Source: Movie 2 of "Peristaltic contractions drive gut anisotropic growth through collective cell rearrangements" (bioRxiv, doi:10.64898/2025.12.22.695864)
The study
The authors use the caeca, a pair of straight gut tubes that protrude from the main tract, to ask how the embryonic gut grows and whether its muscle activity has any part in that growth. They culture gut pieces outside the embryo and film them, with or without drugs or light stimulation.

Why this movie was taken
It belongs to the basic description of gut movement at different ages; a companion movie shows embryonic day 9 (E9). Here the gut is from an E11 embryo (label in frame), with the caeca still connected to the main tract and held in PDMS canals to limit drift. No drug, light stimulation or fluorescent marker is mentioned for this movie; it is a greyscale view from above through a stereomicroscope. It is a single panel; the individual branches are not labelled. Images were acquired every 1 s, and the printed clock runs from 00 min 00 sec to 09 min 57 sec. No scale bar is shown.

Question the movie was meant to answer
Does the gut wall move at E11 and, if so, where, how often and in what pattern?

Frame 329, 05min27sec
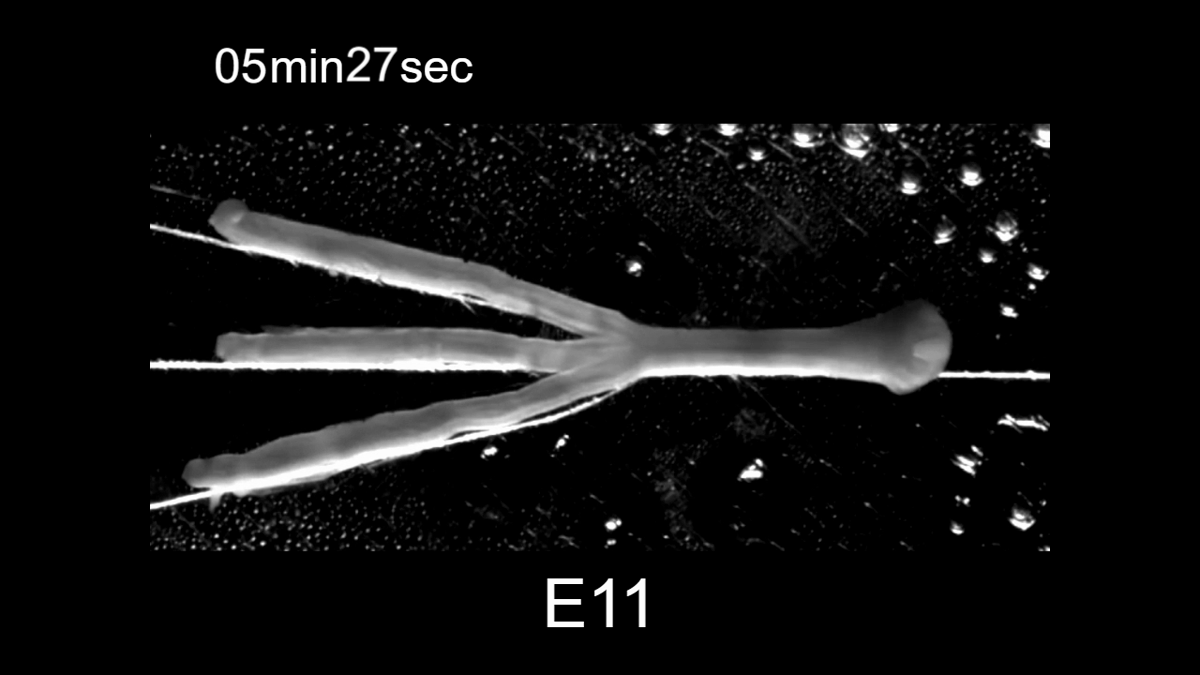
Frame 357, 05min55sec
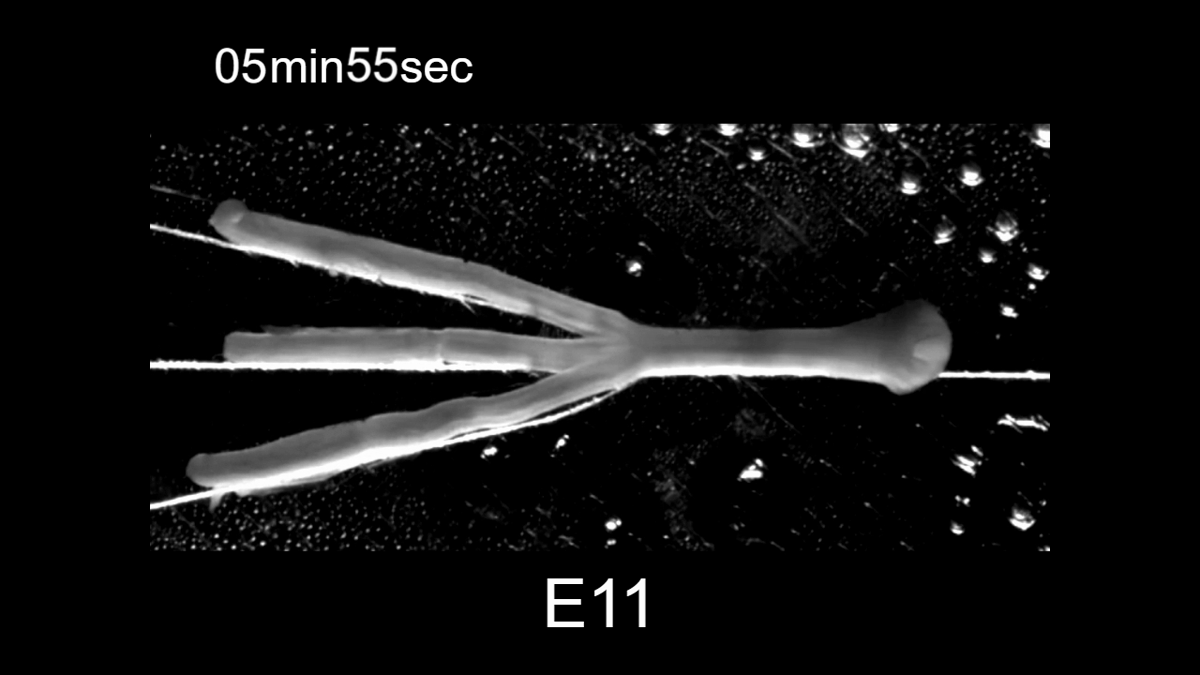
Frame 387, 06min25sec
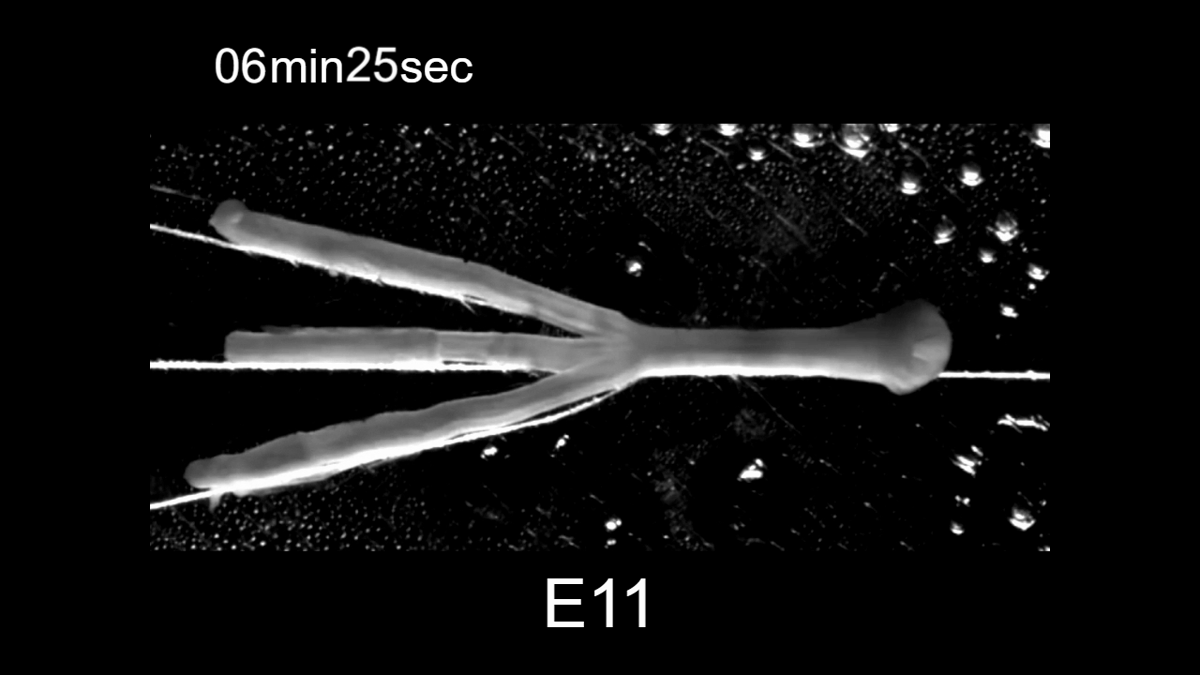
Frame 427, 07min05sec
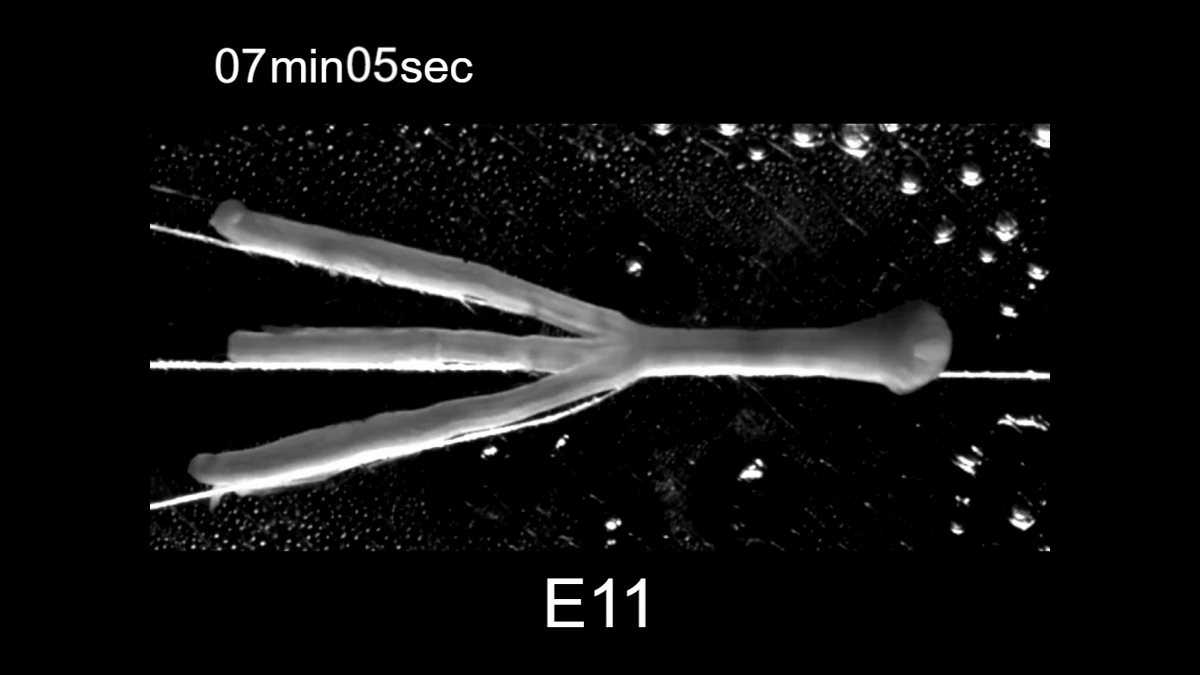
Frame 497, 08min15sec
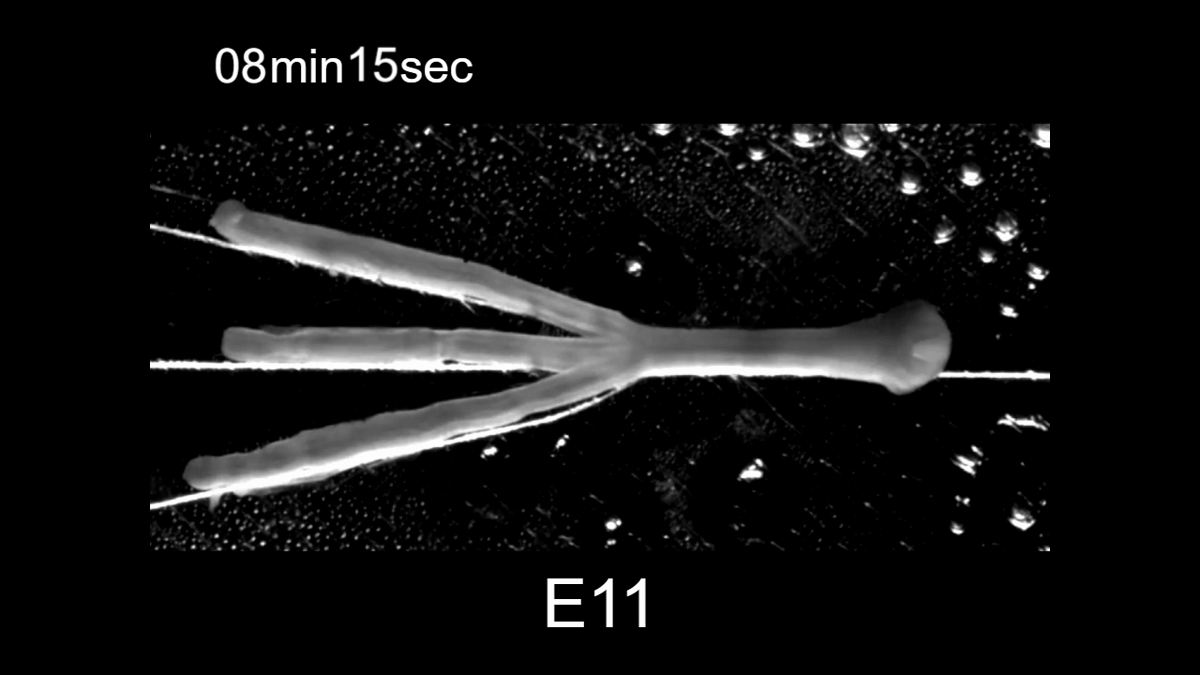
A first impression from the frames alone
A passing wave is followed about ten seconds later by a new ring at the same distal site. Seen: near 05:19 and again near 08:07 a pale ring appears about ten seconds after an outward wave passed, at nearly the same place. It sends one front to the tip and one back toward the junction. Established: excitable muscle has a refractory period and may have latent pacemakers. Inference: the distal wall may fire as it recovers (afterdischarge), be triggered by stretch from displaced contents, or hold a local pacemaker released after a pause. It did not follow every wave: none was noted after the pair reaching the neck at 04:37 and 04:46. A recovery-only account therefore needs an extra condition.

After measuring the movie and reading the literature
Gut wave sometimes re-fires near the blind tip
In the embryonic chick caecum, a minority of the contraction waves arriving near the blind end (4 of 10 in three caeca) were followed about ten seconds later by a fresh contraction born close behind them; whether the passing wave causes it is untested.

The cause is untested: no movie evokes a single wave in an intact caecum, and most arriving waves are not followed by anything. What is seen is this. In the lower caecum a new contraction appears twice just behind an outward wave, at frames 318-319 and 489-490, about 98 and 90 px from the tip end of a 450 px axis. The wall first relaxes, then brightens again 7-9 s after the passing peak at onset, 9-12 s peak to peak. One front follows the parent to the tip; the other runs back and ends on meeting the next outward wave. Signals are over thirty times the noise, and junction and background move no more than 0.2 px. A third, one-sided case starts at 125 px (frame 508), about nine seconds behind the second inward front.

It is a minority event. Two of six assessable waves did it in this caecum and none of two in the upper caecum. In Movie 3, an isolated E10 caecum, two of two waves arriving from the proximal end were followed after 12-13 s, but a locally born outward wave was not. That is four of ten arrivals in three caeca. Five spontaneous and nine light-evoked contractions of proximal fragments gave none, though those pieces have no tip. Movies 1 and 4 could not be scored.

A faint wave from the junction is unlikely: averaging along its expected track shows only decay, while the same measure detects a real follower.

Delays match the shortest repeats of the same wall (10-11 s in pairs; 9-12 s in Movie 3 trains), so local re-firing on recovery is my best reading, at about 45%. An independent distal pacemaker is close behind: the distal wall also fires with no recent wave (Movie 3 at about 187, 218 and 381 s; upper caecum at 104). Rest before the wave does not predict the response. In Movie 2 the rings also fall within 3 s of junction bursts, an equally unlikely coincidence, but Movie 3 has no junction. Stretch by trapped contents could not be measured. The chance figures were computed after seeing the events.

The preprint passages I read count proximal waves and do not discuss this; its E11 kymograph does not match the posted movie. The nearest paper, from the same group, reports distal origins and proposes that forced contractions reset local rhythm, delaying the next by about 30 s in a proximal E12 fragment. What remains new is a distal contraction that sometimes comes early after a passing wave. Single light-evoked waves in many intact caeca, lumen open or closed, would decide.

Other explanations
1. Independent distal pacemaker with chance timing, about 32%. For: distal origins are published; it fires alone as listed above; 6 of 10 arrivals had no echo. Against: a random allowed moment falls 7-13 s behind an arriving wave with probability 0.14 (Movie 2) or 0.02 (Movie 3). That figure is post hoc, per event, and ignores that distal firing comes in trains.
2. Stretch by contents pushed toward the blind end, about 12%. For: the tip bulges dark ahead of the wave. Against: the third case follows an inward wave. Waves reaching the tip without echo count against this and against re-firing alike. Pressure and lower wall not measurable.
3. Shared trigger with the junction, about 8%. For: rings at 318 and 489 fall within 3 s of junction bursts (316, 491), and the upper-caecum inward wave (102-104) with its own; chance about 0.10 each, as unlikely as the post-wave timing in Movie 2. Against: no mechanical shift; Movie 3 has no junction.
4. Faint follower from the junction, about 3%. For: wave F had a follower that stopped near s=280 and, extrapolated, would have arrived when ring 2 appeared. Against: along the parallel track (s 125-220) nothing rises above a smooth decay after C or F, whereas real follower B gives +20 grey levels; two-way spread.

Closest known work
Nearest: PMC11903454 (opened in passages; same group, same organ). Same: wave origins near both caecal ends, latent rhythm in every region. Different: it argues that a passing or forced contraction RESETS and masks local rhythm (a tap delayed the next contraction of E12 fragment P2 by 30.75 s; normal interval about 50 s). Left as new: an early distal contraction timed to a passing wave, seen in some cases only; it does not disprove resetting, since region, age and stimulus differ. I read from the start of Results to Fig. 3 plus searches, not the discussion in full.
PMC8874353 (opened in passages): two-way waves and complicated caecal patterns at E8-E12; the passages do not relate origins to a preceding wave.
PMC5319669 (opened in passages): nucleation and annihilation of waves, E5-E9; no delay-linked nucleation in the passages.
PMC10245550 (abstract only): the cloaca contracts when hindgut waves arrive; another organ.
PMC4639791 (abstract only): pulse splitting and backfiring in a chemical medium; analogy only.

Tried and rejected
Hidden follower from the junction: none after C or F, while follower B is detected. Drift or jolt: at most 0.2 px. Longer rest as the extra condition: fails (D versus C). Fig. 1e as an independent record of these events: times do not match. Shared junction trigger: timing agrees in Movie 2 but cannot apply to the isolated caecum of Movie 3. A fixed echo after every wave: rejected by 6 of 10 arrivals and by 0 of 2 in the upper caecum. Recovery versus stretch: cannot be separated here.

